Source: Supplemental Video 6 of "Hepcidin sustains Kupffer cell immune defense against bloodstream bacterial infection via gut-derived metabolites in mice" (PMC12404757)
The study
The authors infect living mice through the bloodstream with fluorescent bacteria, film the liver by intravital confocal microscopy, and test whether the iron-regulating hormone hepcidin and the gut microbiota affect how Kupffer cells (the liver's resident macrophages) deal with the bacteria.

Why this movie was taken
It compares mice with and without gut microbiota depletion. Four panels: left column Hamp1-/- (hepcidin-1 knockout), right column wild type (WT); top row Control (sterile water), bottom row Abx (cocktail of four antibiotics). Treatment was followed by a 5-day washout, then infection with E. coli-GFP. Blue: Kupffer cells. Green: E. coli. Bacteria overlapping Kupffer cells may look cyan or white. The printed clock runs from 00:00:00 to 00:20:48, probably hours:minutes:seconds (units not labelled). The delay between infection and the first frame is not stated, and no scale bar is visible.

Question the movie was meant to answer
Do genotype and antibiotic treatment affect how many circulating bacteria Kupffer cells capture?

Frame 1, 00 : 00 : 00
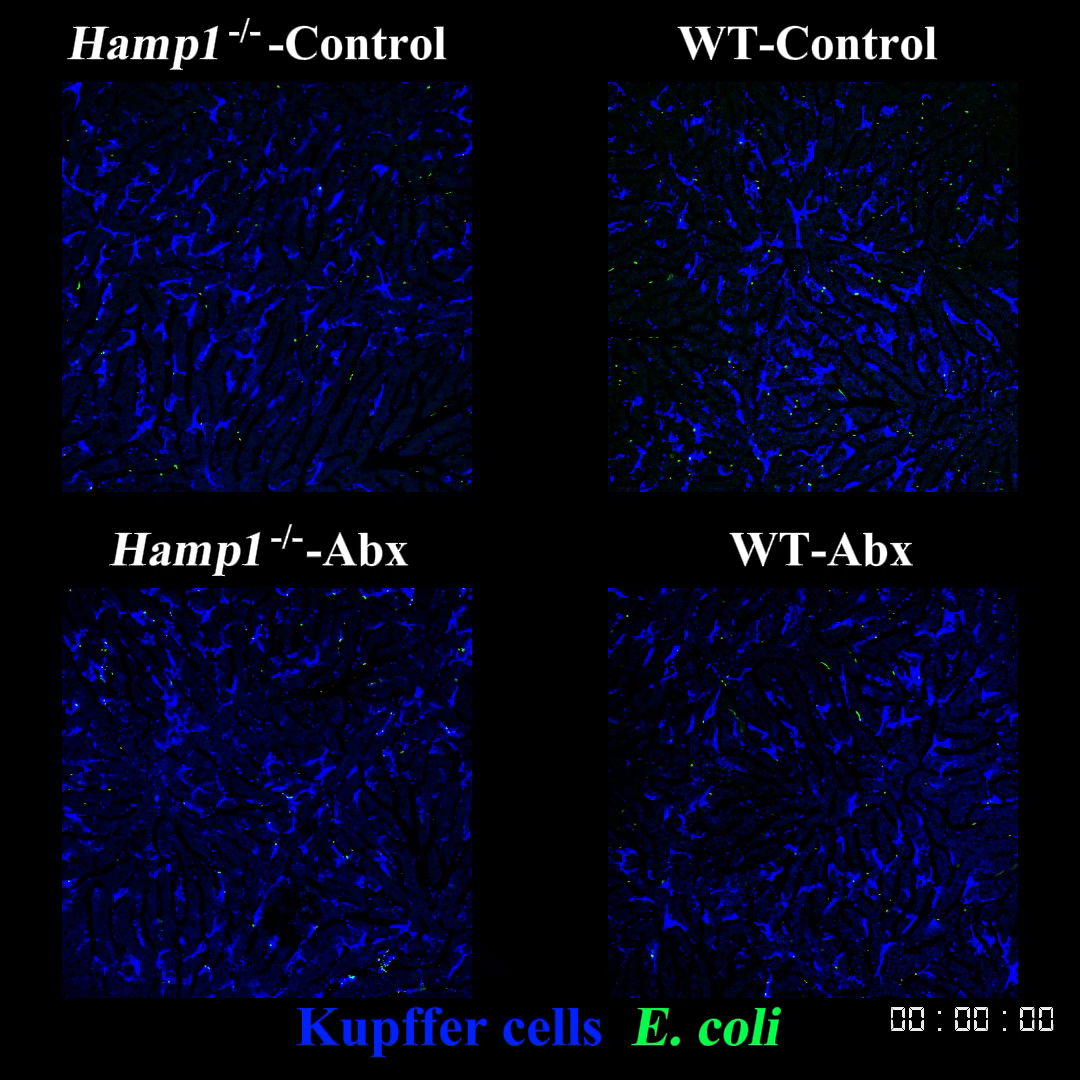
The liver is acting as a blood filter. Blood percolates through sinusoids, the narrow dark channels between faintly visible hepatocyte plates, and Kupffer cells sit in these channels, their branched bodies and processes exposed to flow. In mice generally, they arrest bacteria from flowing blood through complement, scavenger and antibody receptors; for Gram-negative bacteria such as E. coli, capture leans on complement C3 coating, with the receptor less settled (PMC13722319). They then engulf and kill them. In several fields the sinusoids converge, probably on central veins; Kupffer cells look sparse around some of these points, fitting their known periportal bias.

Hepcidin, made mainly by hepatocytes, degrades the iron exporter ferroportin and so retains iron in macrophages. Gut microbes also send signals to the liver through portal blood. Crossing hepcidin loss with microbiota depletion asks whether hepcidin's effect on capture depends on those microbes.

The four livers do not start level. In Hamp1-/--Abx about a quarter of Kupffer cells already carry cyan-white E. coli spots, against under a tenth in each other field, so capture there is well under way, perhaps because filming began later after infection. WT-Control has about as many bacteria in view, but most lie off Kupffer cells, free in sinusoids or on cells out of focus. Elongated signals, clearest in WT-Abx, may be bacteria moving during the scan or filamentous cells. One frame cannot separate attachment from passage, so this is only a baseline.

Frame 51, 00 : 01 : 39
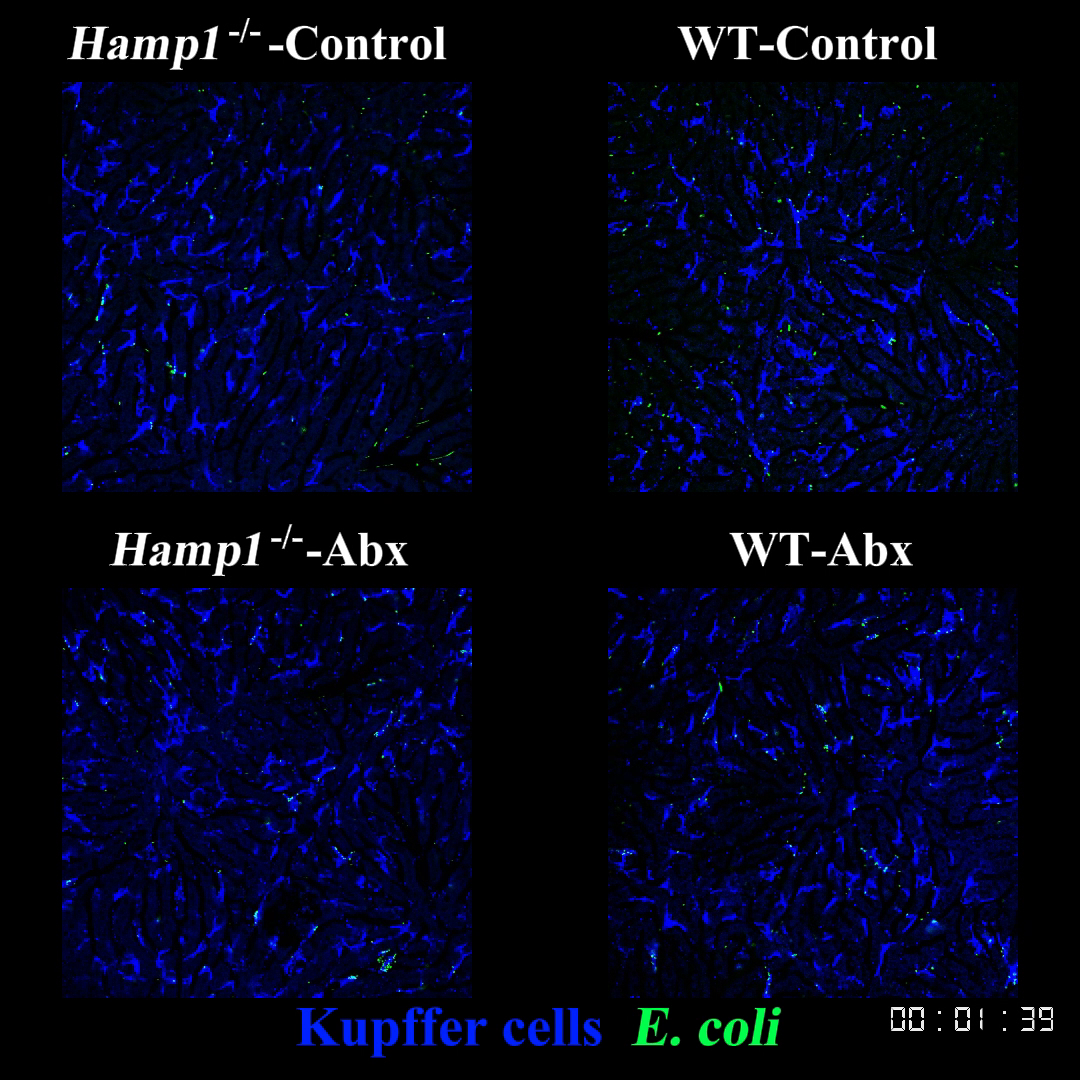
Kupffer cells are now catching bacteria faster than they lose them, most clearly in WT-Abx, where the share of loaded cells rises from under a tenth to about a third and E. coli gathers in cyan-white clusters on several cells. The macrophages keep their positions and shapes, so blood is delivering bacteria to fixed traps. Smaller clusters have built up on a few Hamp1-/--Control cells, and the group already present in Hamp1-/--Abx has grown. Loading is uneven: some cells hold many bacteria while neighbours hold none, probably because local flow feeds some sinusoids more, though receptor differences could contribute.

Most elongated signals in WT-Abx have gone, and new streaks lie along a vessel-like channel in Hamp1-/--Control; this favours bacteria carried by flow over filamentous cells. In WT-Control, spots on Kupffer cells have roughly doubled, but most bacteria still lie off them and change position from image to image, so much of that signal is passing through. Overlap shows association, but cannot yet show engulfment or killing, and unequal bacterial delivery could also separate these four fields.

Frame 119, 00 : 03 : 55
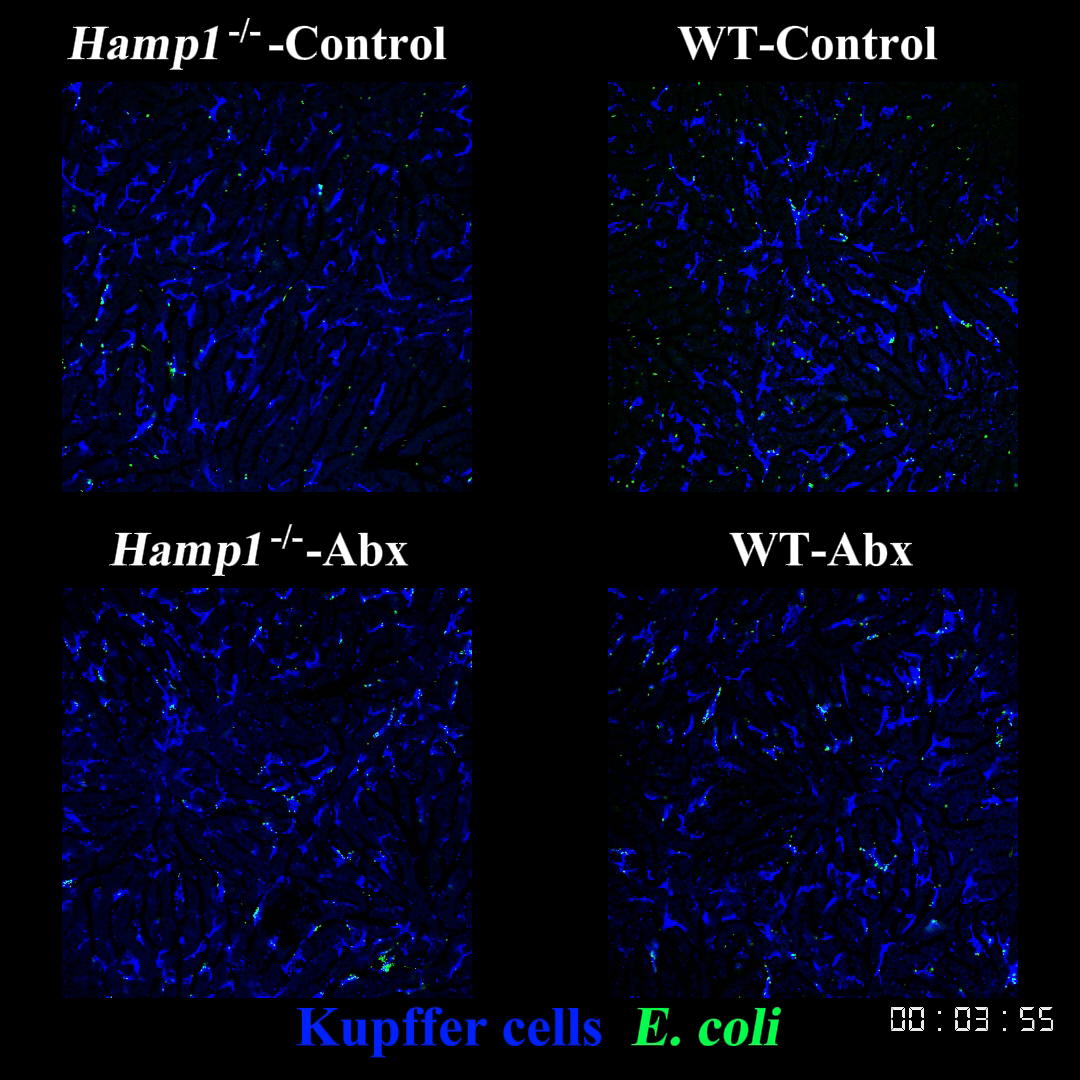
Kupffer cells are now holding bacteria firmly: clusters on individual cells in WT-Abx and Hamp1-/--Abx keep their places for more than two minutes despite blood flow. Passing cells would not do that, so this supports stable adhesion, probably followed by uptake, though overlap still cannot separate the two.

Capture has also spread. In Hamp1-/--Abx, many more Kupffer cells carry bacteria, including the group beside the convergence of sinusoids. In WT-Control, E. coli builds up step by step along the long process of one central Kupffer cell and on another near the field's edge, so these cells do retain bacteria, but later than in WT-Abx. Hamp1-/--Control gains least, mainly by adding to cells already loaded.

Both controls still show many bacteria away from Kupffer cells, whereas fewer lie free in the Abx fields. Faster clearance after microbiota depletion would explain this, but so would a different bacterial dose or time since infection.

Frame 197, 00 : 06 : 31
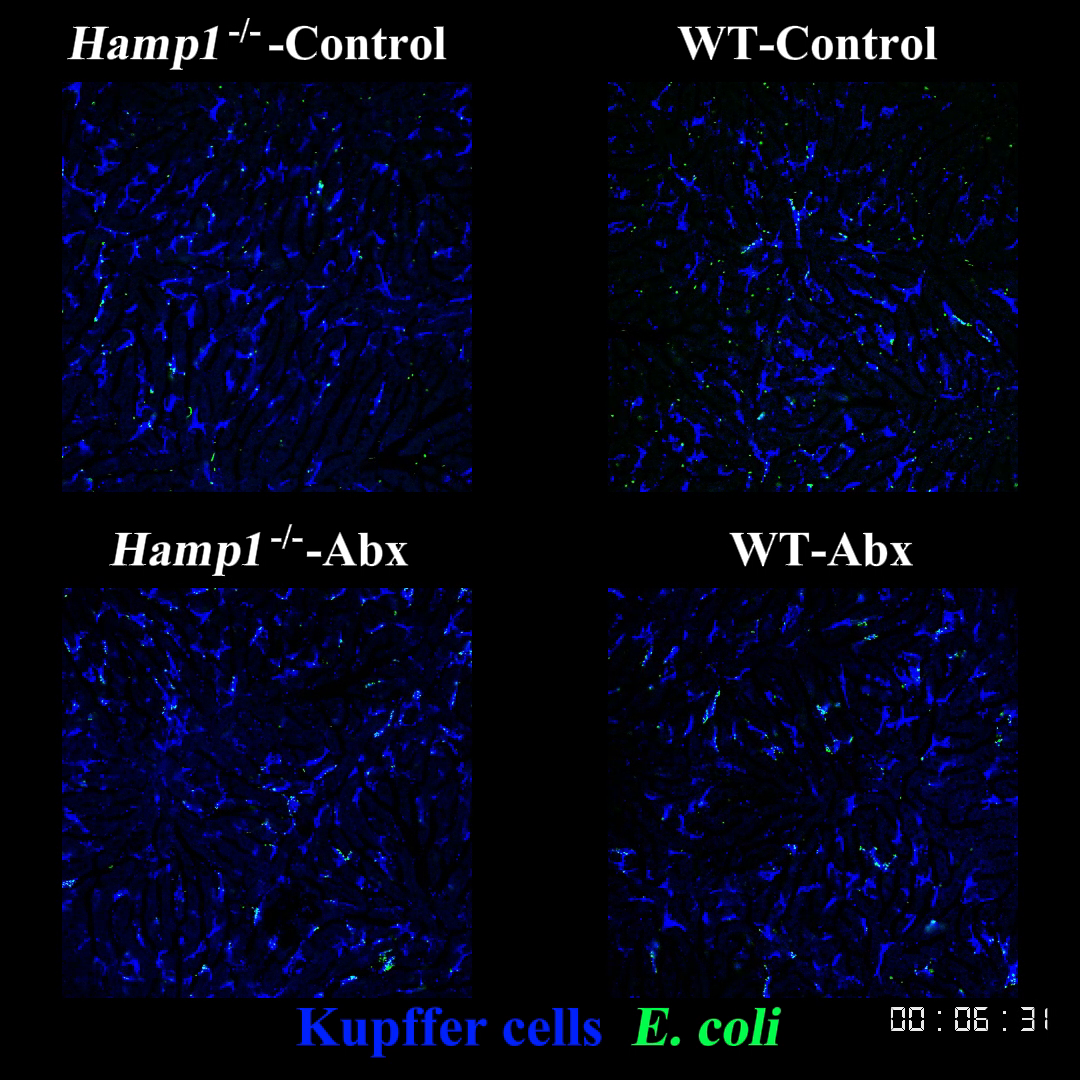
Kupffer cells in Hamp1-/--Control have begun to capture: E. coli spots on them roughly double in this interval, most of the gain after about 05:00, and the share of loaded cells rises from under a fifth to about a third. Free bacteria there fall over the same minutes, as expected if cells are removing them from blood.

WT-Control gains too, but by adding to cells already in use. A cell beside the central one, nearly empty before, acquires a row of E. coli within about a minute and keeps it; the central cell gains bacteria farther down its process, and the cell near the field's edge now carries a chain along its length. Bacteria lining up along bodies and processes suggest that much of the flow-exposed surface can catch them. The share of loaded cells does not rise.

Hamp1-/--Abx gains in the first half of the interval and then levels off, with nearly half its Kupffer cells loaded; WT-Abx adds little. Few bacteria lie free in either, and many neighbouring cells remain empty, so capture is probably slowing for lack of circulating bacteria rather than lack of binding capacity. Most held clusters remain GFP-bright, so there is no clear sign of bacterial destruction yet.

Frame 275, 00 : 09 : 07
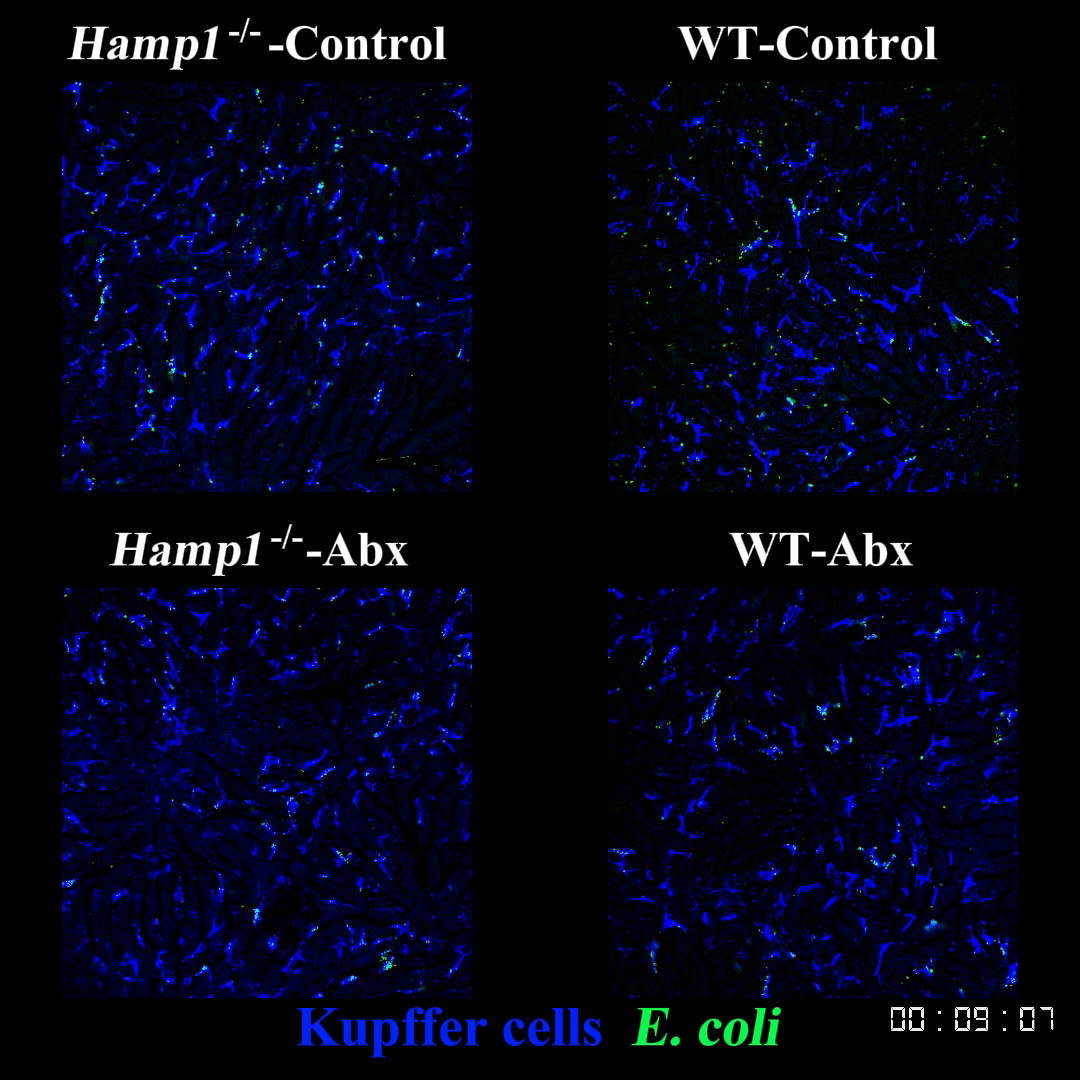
Kupffer cells in Hamp1-/--Control are now capturing at their fastest. Cyan-white E. coli spots on them double again in about two and a half minutes, from about 100 to 200, and the share of loaded cells goes from a third to about 60%. The rise is steepest from about 06:45 to 08:30, and new spots stay, as expected of adhesion. Kupffer outlines do not change during the surge, which argues against a focus shift revealing bacteria already bound. Visible free bacteria do not increase either, so a pulse of delivery is not seen. More efficient arrest, through slower local flow or rising complement coating of the bacteria, is a possible cause, but the movie reports neither. Without hepcidin these macrophages can clearly bind E. coli.

A streak lies in the channel where Hamp1-/--Control sinusoids converge, probably bacteria escaping through a central vein. WT-Control still has many bacteria off Kupffer cells; its loaded cells, especially the central one, gain more, but few new cells join.

The Abx fields have stopped gaining. WT-Abx holds steady, whereas bacterial signal in Hamp1-/--Abx has passed its peak and slipped by roughly a tenth, while clusters keep their places. Few free bacteria remain in either.

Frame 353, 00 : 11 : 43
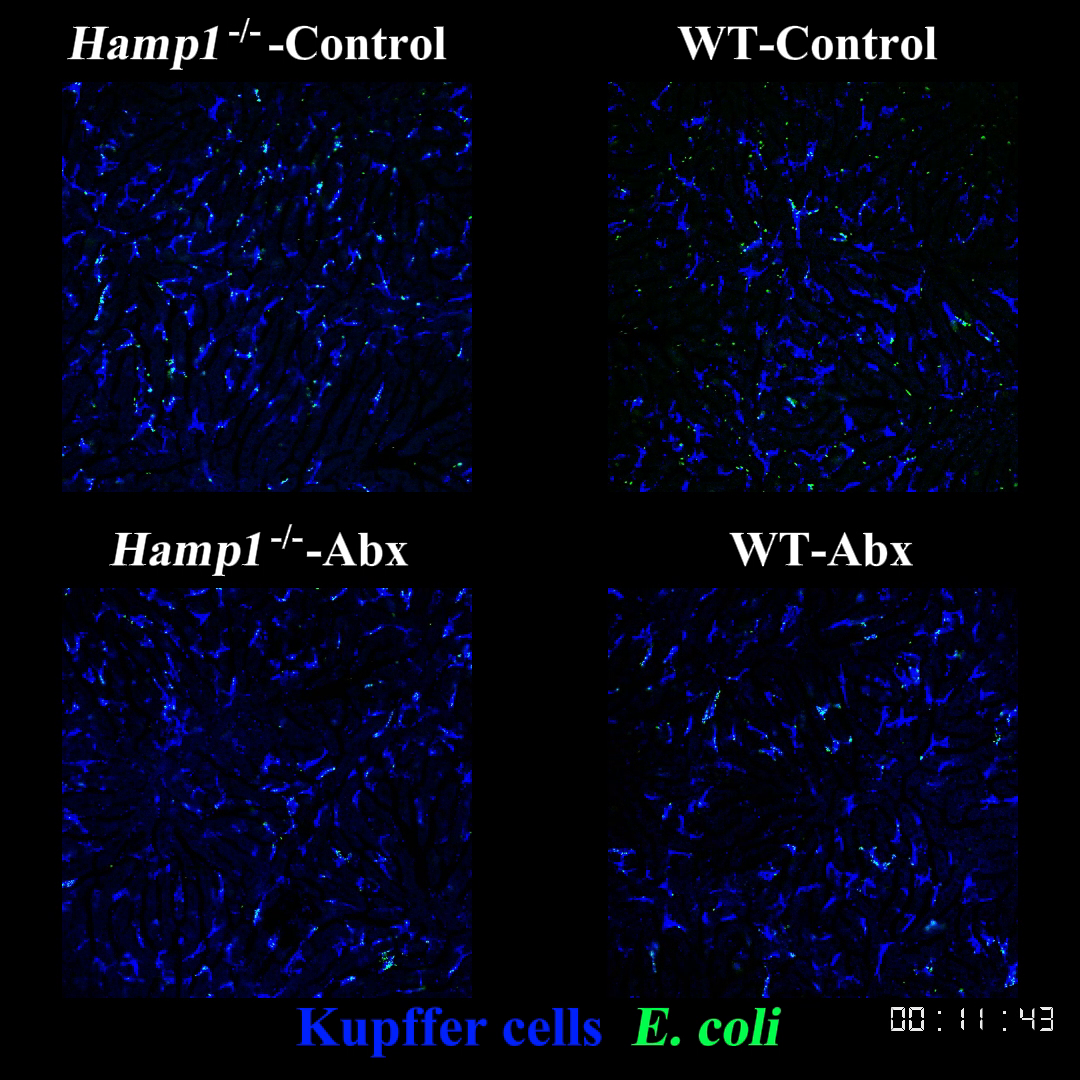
Kupffer cells in Hamp1-/--Control have moved from capturing to holding. Practically every E. coli spot present on them at the start of this interval is still there, with only modest additions in its early part. This supports real adhesion. The streak where the sinusoids converge is gone, as expected of bacteria in transit, and only scattered bacteria now lie in the open channels, so a falling supply probably contributes to the plateau.

WT-Control differs: its Kupffer cells exchange bacteria. Signal thins by about a tenth on the central cell, the neighbour that had acquired a row, and the chain-bearing cell, while other cells gain, and about a fifth of the spots held at the start have gone. They go abruptly and one at a time while the Kupffer outlines stay the same, which fits detachment or movement along the cell better than a focus shift or slow GFP loss in phagosomes. Many bacteria still lie off Kupffer cells there and can refill the vacated places.

WT-Abx is nearly static, with clusters bright and in place. In Hamp1-/--Abx the clusters keep their places, but total bacterial signal drops by nearly a fifth. Acidic quenching of GFP, early degradation, bleaching or slight drift could each explain that.

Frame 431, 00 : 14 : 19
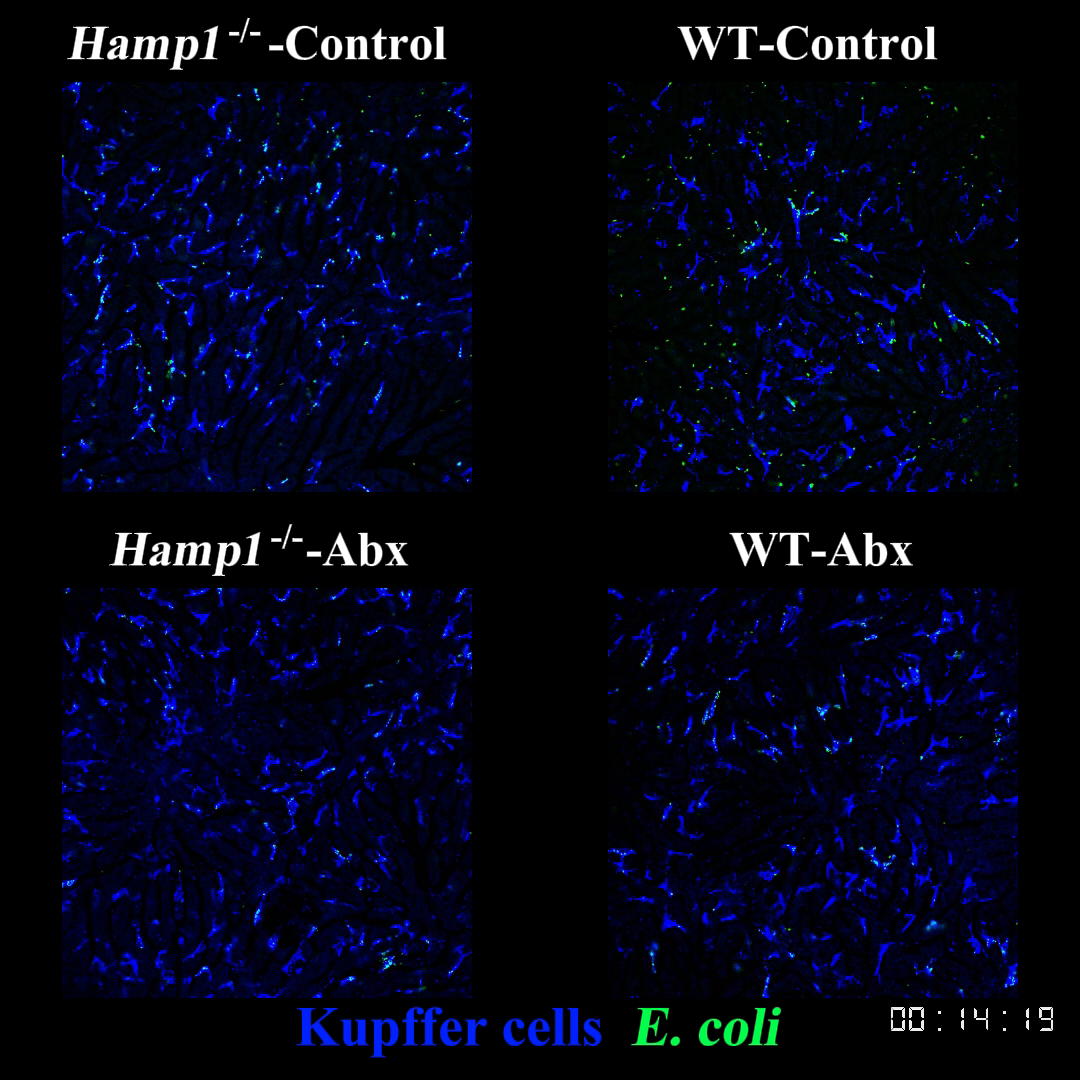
Kupffer cells in WT-Control are again loading E. coli: the branches of the central cell, its neighbours and a cell beside the chain-bearing one all gain, and bacterial signal on Kupffer cells rises by roughly a sixth. About a sixth of the spots held at the start of the interval disappear meanwhile, so losses are being outpaced by new arrivals. The Kupffer outlines stay constant through the dip and the recovery, so turnover of bound bacteria explains both better than focus does. This field still has the most bacteria away from Kupffer cells, which can resupply these traps. Those that stay put there may be held by endothelium or by cells out of focus.

In Hamp1-/--Control nearly every loaded cell keeps its bacteria, supporting stable adhesion, with little net gain. WT-Abx clusters persist, slightly dimmer. In Hamp1-/--Abx fading goes on: signal drops by another fifth, making about 40% since its peak near 06:00, while most spots remain in place but weaker. Dimming in place points to loss of GFP from held bacteria more than to detachment; acidic quenching or degradation in phagosomes could do this, and bleaching or drift could contribute. No bacteria lie free to replace them.

